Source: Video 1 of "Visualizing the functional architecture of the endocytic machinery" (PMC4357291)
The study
The authors track fluorescently tagged endocytic proteins in living budding yeast (Saccharomyces cerevisiae) to work out where and when they sit at endocytic sites during vesicle formation.

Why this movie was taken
It is an example of the local photobleaching experiments. The cells express GFP-Act1 (GFP-tagged actin) from a plasmid in addition to their normal untagged actin; single channel, shown in grey, where brighter means more unbleached GFP-actin. Cells are imaged at their equatorial plane by wide-field epifluorescence, at room temperature, and endocytic sites appear as fluorescent patches. A 488 nm laser focused to a spot of about 0.5 µm is used to bleach an individual patch at the cell equator. The caption does not say which patch is targeted or in which frame. One panel, no clock; the video plays in real time, but the frame interval is not stated for this movie (single-channel exposures in the study were 80-100 ms). Scale bar 2 µm.

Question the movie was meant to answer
What happens to the GFP-actin signal at an endocytic site after it is locally bleached, and where does any later signal lie relative to the cell surface?

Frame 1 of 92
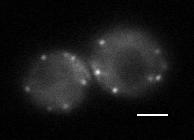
Two neighbouring budding yeast cells are taking up membrane by clathrin-mediated endocytosis, and each GFP-actin patch along their edges is probably one endocytic site, or a vesicle just released from one. From other work, Las17 and type I myosins at the plasma membrane activate Arp2/3, which nucleates a branched actin network around the membrane bud. The network is coupled to the coat by Sla2 and epsins, so its growth pulls the membrane inward against turgor pressure. An actin patch lasts roughly 10 to 20 seconds, then the vesicle pinches off and cofilin and its partners take the network apart.

Both cells hold several patches of unequal brightness at or just inside the cortex, as expected if sites start independently and carry different amounts of actin, though focus also matters. The haze between them is mostly unassembled GFP-actin, the pool that feeds growth; the dim round interior of one cell is probably its vacuole. No cables stand out, consistent with formins incorporating tagged actin poorly.

Bleaching one patch will mark its existing actin dark. Fresh subunits from the pool would then reveal where assembly occurs: signal returning at the membrane would mean new actin is added there and older network moves inward. No patch is recognisably bleached yet.

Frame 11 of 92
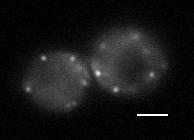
Sites in the right-hand cell are passing from membrane-bound to internalised actin, each on its own schedule. The patch on its far side moves roughly 0.4 µm inward while staying bright, and the one above it travels further and fades, as expected of released vesicles that keep their actin coat while moving through the cytoplasm. The patch near the upper shoulder facing the other cell dims gradually with a smaller inward shift, which probably reflects cofilin-driven disassembly, though drift out of focus could add to it.

A diffuse new spot near the top of this cell may be a starting site or a patch entering focus. The two brightest patches, on its side facing the neighbour and at its lower edge, hold position, so their networks probably remain tethered to the membrane. In the other cell, the outer-edge patch brightens, consistent with net assembly.

No loss can yet be assigned to the laser: a small inner patch vanished quickly, but moving out of focus would look the same.

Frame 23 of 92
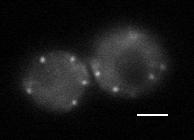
Actin networks are turning over at individual sites, with assembly and disassembly running side by side in the same cytoplasm. In the left-hand cell, the lower-edge patch and the one facing the neighbour roughly double in brightness in place, which suggests Arp2/3-driven assembly outpacing loss at the membrane, though focus may contribute. A faint spot beside the lower patch disappears. The outer-edge patch keeps most of its brightness and creeps about 0.1 µm, mostly along the cortex, so its network probably remains tethered.

In the right-hand cell, the upper-shoulder patch finishes fading and the weak inner one beyond it disappears, while a faint patch at the far edge brightens. The internalised far-side patch drifts along the cell side and then partly back, dimming and sharpening again. This wandering fits a released, still actin-coated vesicle moving in and out of focus rather than one being pulled steadily inward.

The brightest patch, facing the neighbour, loses about a quarter of its signal without leaving the cortex. Because other patches gain actin over the same frames, net disassembly is likelier than general imaging bleaching or a laser hit. No targeted bleach is recognisable yet.

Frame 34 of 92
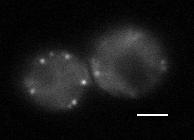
The lower-edge site of the right-hand cell has probably finished its cycle, releasing or dismantling its actin network. Its patch keeps its place and most of its brightness through frame 27; at frame 28 it shifts about 0.13 µm and drops to less than half, and by frame 29 it is gone. This is quicker than the slow fading of the internalised far-side patch, so a released vesicle leaving the focal plane, or rapid cofilin-driven disassembly, are both possible. A laser hit is unlikely: a 488 nm beam strong enough to bleach should make GFP-actin flash, and no frame shows a flash or a dark area in the surrounding haze. The targeted bleach is therefore still to be identified.

The neighbour-facing patch of the same cell keeps dimming, while two faint patches sit at its far edge. In the left-hand cell, the neighbour-facing patch brightens in place, consistent with net assembly, and weak new spots appear at the top and beside the lower patch. The outer-edge patch moves about 0.2 µm inward with an irregular path, probably a vesicle just released.

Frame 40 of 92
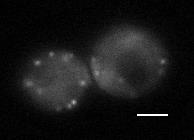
Several endocytic sites in the left-hand cell are now moving into release and disassembly while others load actin. The outer-edge patch travels nearly 0.5 µm inward and almost disappears, which supports the earlier reading of a released vesicle now losing its actin coat, probably through cofilin. The upper patch nearer the neighbour shifts about 0.2 µm inward, then breaks into diffuse signal, while the upper-left patch dims and moves mainly along the cortex. The neighbour-facing network has passed its peak: it dims with only a slight inward shift. Meanwhile, patches at the top, the outer side and beside the lower patch strengthen, consistent with Arp2/3-driven assembly; the top one has grown steadily, without moving, since about frame 27.

In the right-hand cell, the upper far-edge patch brightens and a new spot forms at the neighbour-facing edge, beside the older patch that fades further. The lower-edge site regains no patch. A spot does appear during frames 36–40 about 0.55 µm further into the cell, roughly 1 µm from the membrane; it is probably a vesicle crossing the focal plane, possibly the one released from that site.

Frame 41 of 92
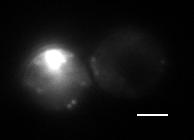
The targeted bleach happens here, at the top of the left-hand cell, where the focused 488 nm beam drives GFP-actin to emit a saturating burst within one frame. This is laser-excited fluorescence, not a surge of actin assembly. Everything else looks about three times dimmer, including the whole neighbouring cell, which most likely reflects each frame's brightness being rescaled and not a loss of actin. The likeliest target is the top cortical patch that had been strengthening up to frame 40, so its network was probably still growing.

The saturated glow is about 1.1 µm across, wider than the nominal 0.5 µm spot, and is centred about 0.4 µm inside the top patch because GFP-actin in the cytoplasm below it is excited too. Actin in that cytoplasm, in patches above or below the focal plane, and perhaps in the adjacent upper patches, may therefore also lose some fluorescence. Bleaching should destroy fluorophores while leaving filaments and Arp2/3 activity largely intact, and unbleached monomers from the rest of the cell can diffuse back in quickly. The lower pair of patches persists outside the burst.

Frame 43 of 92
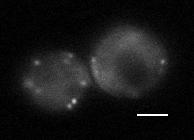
The laser has stopped, leaving the site at the top of the left-hand cell dark. During the pulse the burst was already smaller by frame 42, consistent with GFP being destroyed as it emitted, and by frame 43 no distinct patch remains there. Its actin network is probably still present, with bleached subunits locked into the branched filaments, so this is the starting point for recovery: any new spot should report unbleached actin added from now on.

The bleach is local. The upper-left, neighbour-facing and lower paired patches keep their brightness and place, and a small cortical patch beside the target, with a diffuse spot just inside it, also remains visible. The haze around the target is about a fifth weaker than before the pulse, while the haze in the lower half of the same cell is hardly changed. The loss near the target probably combines bleached mobile GFP-actin with bleached out-of-focus patches in the beam's path. Most of the cell's pool therefore still appears fluorescent and able to report new assembly, although a local shortage could dim the first part of recovery.

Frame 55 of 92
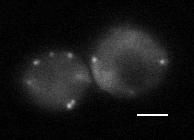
The bleached site at the top of the left-hand cell is probably adding fresh actin. A faint spot appears at the cell edge by about frame 47, is distinct by 49 and by 55 has about three quarters of the brightness the patch had just before the pulse. It brightens about as fast as the same patch was growing before bleaching. On average it lies within about 0.02 µm of the pre-bleach patch, which favours the same site, although a new site starting there would look similar. If so, its Arp2/3 machinery survived and is incorporating unbleached subunits from the pool. The signal shows no inward movement yet, which favours assembly near the plasma membrane, where WASP-family proteins form the nucleation template in other work (PMC6086932). The older dark network would lie further inside, but it cannot be seen.

The cortical patch beside it also strengthens in place, consistent with assembly or partial recovery from stray bleaching. The lower pair sit side by side along the cortex: the one nearer the neighbour dims as the other brightens, showing separate schedules in one cytoplasm. The neighbour-facing patch, already past its peak, is gone by frame 45 through disassembly or loss of focus. The unbleached right-hand cell loads actin at its neighbour-facing edge.

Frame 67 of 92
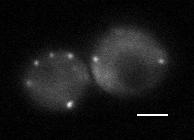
The top site of the left-hand cell is probably still incorporating unbleached actin. Its spot reaches the brightness the patch had just before the pulse by about frame 60, some 17 frames after bleaching, and then levels off. Either bleached subunits have been replaced by turnover or as much new actin has been added again; the dark network is invisible, so the movie cannot separate these. In fission yeast, bleached endocytic actin-network proteins also recover nearly fully, within 1 to 2 seconds, and subunits turn over several times per event (PMC6977972). Between about frames 60 and 65 the spot moves inward by roughly 0.08 µm while the cell edge stays put. This fits new actin added at the membrane, by Arp2/3 activated by Las17 and the myosins, then being displaced inward, although a new neighbouring site remains possible.

At the lower edge, the side-by-side pair resolves into one bright, slightly elongated spot by frame 61. The network nearer the neighbour has probably disassembled while the other kept assembling, although the two may simply have come too close to separate. The outer-edge patch also gains signal.

In the right-hand cell, the neighbour-facing and far-edge patches each creep less than 0.1 µm inward, too little to show internalisation.

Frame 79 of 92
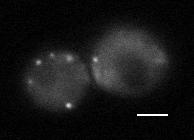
The bleached site at the top of the left-hand cell probably now holds actin assembly and loss near balance. Its spot stays close to the cell edge, moves no more than a few hundredths of a micrometre and keeps about the brightness it had just before the pulse, neither gaining nor clearly losing signal. A steady level fits unbleached subunits entering near the plasma membrane as fast as others leave, or a network that has simply stopped growing; a new neighbouring site is not excluded. Several unbleached patches stay brighter, so this may be a small network.

The cortical patches on either side behave differently. The neighbour-side one shifts about 0.15 µm inward and turns diffuse by frame 79, perhaps starting release and disassembly. The outer one stays compact and slides a similar distance mainly along the cortex.

In the right-hand cell, the far-edge network holds its place at the edge until frame 73. It then moves about 0.2 µm, roughly 0.14 µm of it inward, as it dims, and is only diffuse signal by 77–79. Movement and fading together fit a vesicle released and shedding its actin, though loss of focus could contribute. The neighbour-facing patch remains tethered.

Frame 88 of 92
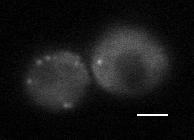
The actin at the bleached site is probably now leaving its steady cortical state. From frame 80 to 84 the returned signal creeps about 0.08 µm further inward and loses roughly a third of its brightness, then blurs at 85. A compact spot reappears by 87–88, about 0.3 µm from its place at frame 79, mostly along the cortex and only about 0.1 µm inward. This could be newly added actin carried off as a vesicle releases, but an adjacent site coming into focus is equally possible. The earlier return at the membrane remains the stronger evidence for where subunits add.

Most unbleached networks of this cell pass into net loss. The neighbour-side patch turns diffuse and drifts over 0.5 µm along the cortex, fitting a released vesicle shedding actin. The upper-left patch loses about half its signal in place. The outer-edge patch brightens until 82–83, then fades in place, while the lower patch dims and elongates, suggesting two sites again or a network breaking up.

In the right-hand cell, the neighbour-facing patch, previously tethered, moves about 0.3 µm inward while staying compact, consistent with internalisation.

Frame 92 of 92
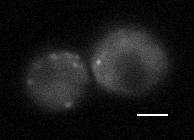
The bleached region's actin ends the movie without a clear inward departure. The compact spot that appeared near it by frame 88 slides back along the cortex by about 0.3 µm and spreads into weak signal. This weakens my suggestion that new actin was carried off on a vesicle: overlapping sites or focus changes fit as well. The main evidence remains the earlier return at the cell edge, which fits fresh subunits entering near the plasma membrane, with identity of the site uncertain and the dark older network unseen.

Nearby unbleached networks keep turning over. The upper-left patch fades within about three frames, by disassembly or loss of focus. The neighbour-side patch becomes compact again and a faint spot emerges beside it at the edge, so its earlier blurring was not simply progressive disassembly. The lower signal becomes a single spot, possibly because one of two sites was lost.

The right-hand cell's neighbour-facing patch stays compact but wanders about 0.2 µm and returns, with no further internalisation.

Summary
Yeast endocytic sites build Arp2/3-branched actin networks that, in other work, pull the coated membrane inward before the vesicle is released and its actin disassembles. The frame interval is unstated, so timings are in frames, and frame brightness appears rescaled to a constant mean, so brightness is compared only between patches or at one site. From frames 1–40 both cells ran these steps asynchronously: some patches brightened in place, others moved inward by up to about 0.5 µm and faded, fitting internalisation and disassembly, although focus changes could mimic either.

At frames 41–42 the laser excited and bleached GFP-actin at the top of the left-hand cell, where a patch had been growing since about frame 27. By frame 43 the probable target was dark, the haze around it had dropped by about a fifth, and other patches persisted. A faint spot returned at the cell edge by about frame 47, regained the pre-bleach brightness by about 60, moved roughly 0.08 µm inward by 65 and held level through 79. It then dimmed, crept inward again and blurred at frame 85; signal nearby shifted along the cortex and was diffuse by 92. Unbleached sites meanwhile kept assembling and fading.

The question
The movie answers this partly. The bleached site lost its distinct signal by frame 43, and GFP-actin signal returned within about 0.02 µm of the pre-bleach patch (frames 47–55 against 33–40), at the cell edge. This supports the same site, though a new neighbour is possible. The signal brightened about as fast as the patch had grown before the pulse. Return at the cortex followed by a small inward shift fits unbleached subunits being added near the plasma membrane and then displaced inward. However, the older, dark network and the membrane itself are unlabelled, so one event cannot show that new actin lies outside old actin, or that old actin moved inward. Averaged recoveries with a coat or membrane reference would be needed.

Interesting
1. The right-hand cell goes from about six distinct patches at frame 1 to one at frame 92, while its haze persists. Fewer sites may be starting, perhaps from cell-cycle polarisation or light stress; focus or chance could explain it too. Confidence is low. Z-stacks with Abp1 and Sla1 at several light doses would test this.

2. The lower edge of the left-hand cell holds paired patches twice: a pair around frames 9–17, and a second one from about frame 31 that appears as a single spot from 61. This could be a cortical region favouring initiation, or one network splitting and merging. Confidence is moderate for the pairing, low for the cause. Two-colour imaging of a coat protein and actin would count the sites.

3. The recovered signal climbs back to its pre-bleach level and then levels off for about 20 frames. Since bleached subunits are dark, either turnover replaced the old actin or the network roughly doubled. Rapid turnover has support in fission yeast, where single molecules stay about 1–2 seconds in patches that last about 20 seconds (PMC6977972). Confidence is high for the recovery, low for its cause. Bleaching at defined stages, with Sla1 marking internalisation and a second, unbleached colour measuring total network, would separate these.

